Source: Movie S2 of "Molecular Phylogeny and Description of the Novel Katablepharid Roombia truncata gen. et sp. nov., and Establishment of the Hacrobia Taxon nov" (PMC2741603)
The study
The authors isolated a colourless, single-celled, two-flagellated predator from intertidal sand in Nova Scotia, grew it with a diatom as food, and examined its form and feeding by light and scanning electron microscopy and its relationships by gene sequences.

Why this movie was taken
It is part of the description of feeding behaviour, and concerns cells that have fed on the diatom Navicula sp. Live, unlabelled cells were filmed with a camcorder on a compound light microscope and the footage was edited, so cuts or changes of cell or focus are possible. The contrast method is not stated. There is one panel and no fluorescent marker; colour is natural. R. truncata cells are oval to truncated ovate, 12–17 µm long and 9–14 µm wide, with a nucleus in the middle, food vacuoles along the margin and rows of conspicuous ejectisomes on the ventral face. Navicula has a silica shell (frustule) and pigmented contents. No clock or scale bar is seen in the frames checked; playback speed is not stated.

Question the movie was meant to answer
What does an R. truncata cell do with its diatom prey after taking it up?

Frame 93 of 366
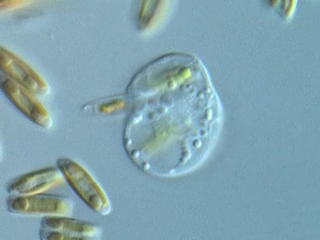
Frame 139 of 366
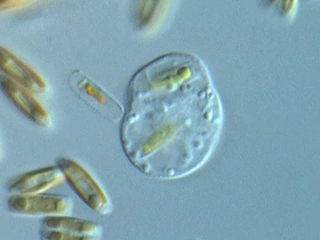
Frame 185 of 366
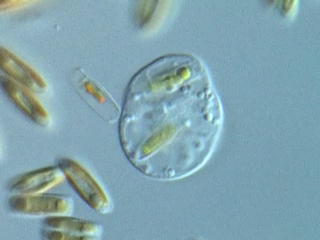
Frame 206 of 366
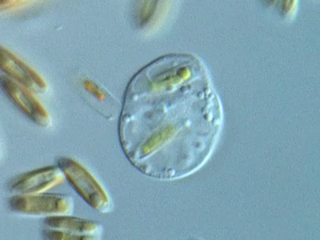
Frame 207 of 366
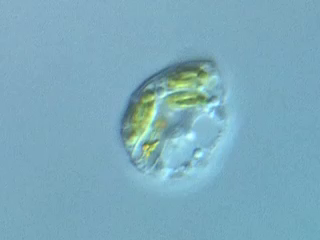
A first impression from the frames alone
Each cell releases its most degraded-looking meal and keeps greener ones, even one beside the exit. Seen: cell 1 voids a nearly clear shell with a compact orange-brown residue, while a parallel yellow-green meal right next to it stays. Cell 2 voids a shell with golden-orange clumps and keeps three greener meals, one of them touching the exit site. Inference: release is probably licensed vacuole by vacuole when digestion is finished, not by position or by a general purge. Vacuole age, order of uptake and chance remain alternatives with only two events.

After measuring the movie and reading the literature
Predator voids its most spent diatom, keeps others
In two of two filmed discharges, one in each of two Roombia cells, the swallowed diatom pushed out was the emptiest and most orange of the meals in view, but what triggers release, digestion or simply age, was not tested.

The movie cannot say what triggers release: no meal is followed from uptake, so age, order and vacuole chemistry are unmeasured. What it shows is narrower. Roombia truncata swallows diatoms whole and must throw out the glass shells. In two of two discharges, one per cell, the shell that left was the emptiest and most orange meal in view.

Pigment filled 19% of the voided shell in cell 1 against 45% and 68% of the two kept meals, and 34% in cell 2 against 74-84% of the three kept. The voided residue was the most orange in all 40 frames sampled, and the ranking survived changed outlines and thresholds. These frames are repeats of two cells, not replicates. The residue was orange before release, so exit did not produce the colour. One kept meal in cell 2 touches the exit, so closeness alone did not decide there.

Some measurements speak against a clean reading. Total pigment does not separate the meals: cell 1's voided meal ties with one kept meal, and cell 2's exceeds one. Uneaten diatoms are brown and score as orange as the residue in cell 1, so colour is not a clock. At one time point the narrowest colour comparison in cell 2 has slightly overlapping intervals.

Digestion as the trigger is therefore possible but untested. First-in, first-out release predicts the same footage. Cell 1's voided meal lies between two greener ones, which weighs against strict release by position, not against release by age. Picking the most spent meal in both cells has a chance of one in twelve, or one in nine if two meals in cell 2 are one diatom, and the authors selected clips of empty-shell disposal.

Movie S1 shows no discharge of a spent meal. It has one contrary pairing: a fresh brown diatom comes away while an older yellow meal stays. I read it as dropped prey because full enclosure was not seen.

The paper already reports overlapping meals and exocytosis of frustules with pigmented debris after digestion, and Figure 4b shows cell 1 with its kept meals. Release of last-stage vacuoles is known in Paramecium, and staged diatom digestion with expelled walls in an amoeba. What is left is an explicit comparison in two cells: an ordinary case of late-stage egestion. Timed meals, with a slow-digesting prey given first, would separate age from digestion.

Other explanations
These are triggers behind the same description and can overlap.
1. Age, first-in first-out, digestion only correlated: about 45%. Predicts both events equally. Uptake order unseen, so nothing here counts against it. Cell 2's voided meal is the most posterior, cell 1's lies between two greener ones; position is not age.
2. Position or access alone: about 10%. For: both voided shells lie end-on near the margin. Against: 1 kept meal touches the exit in cell 2 and 1 runs parallel to the voided one in cell 1, judged by eye, in projection.
3. Author clip selection plus chance as the whole account: about 15%. The movie was made to show empty-frustule disposal; selection certainly contributes.
4. Focus, splice or white-balance artefact: under 5%. Ranking holds within single frames, 40 of 40 sampled, and when outlines are changed.
5. Stress from slide or light releasing the ripest vacuole: about 5%, untestable. A general purge is not seen: 0 of 5 kept meals was lost by clip end.
6. Green meals kept as stolen plastids: under 3%; no test here.

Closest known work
Nearest: PMC2741603 (opened): same organism and cell; frustules exocytosed after digestion, overlapping meals. Left as new: only the explicit voided-versus-kept comparison in 2 cells.
PMC10434026 (opened): an amoeba digests Phaeodactylum in separate vacuoles through early, middle and late stages (about 6, 18, 24 h) and expels undigested walls. Differs: fixed TEM, no choice between vacuoles in a live cell.
PMC11839807 (opened): Paramecium DV-IV vacuoles, the last stage, fuse at the cytoproct. Same principle of release by stage; differs in fixed exit.
PMC11358034 (opened): vampyrellid voids empty walls from a waste vacuole while food stays in secondary vacuoles. Differs: sorting between compartments.
PMC6775998 (opened): two katablepharid cultures convert chlorophyll to cyclopheophorbide enols; nothing on egestion in the passages read.
PMC13515405 (opened): digested Chlorella turn brown in Paramecium; colour as a rough stage only.

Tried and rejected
Splice, duplicate-frame, focus and outline artefacts: rejected. Colour as a simple digestion scale: rejected, since fresh diatoms are also brown. Summed pigment as a measure of spent meals: came out against, as it does not separate voided from kept. Automatic colour threshold merged the neighbouring meals at f76, so hand outlines were used; they were not drawn blind. Movie S1's lost diatom as refutation: not accepted. Its colour index 0.33-0.41 is close to the free diatom's 0.34-0.38, the older kept meal is 0.11-0.13, and full enclosure is not seen. It still shows that unspent prey can come off. Ten searches gave no paper on selective diatom egestion in katablepharids; open-access title and abstract search only.

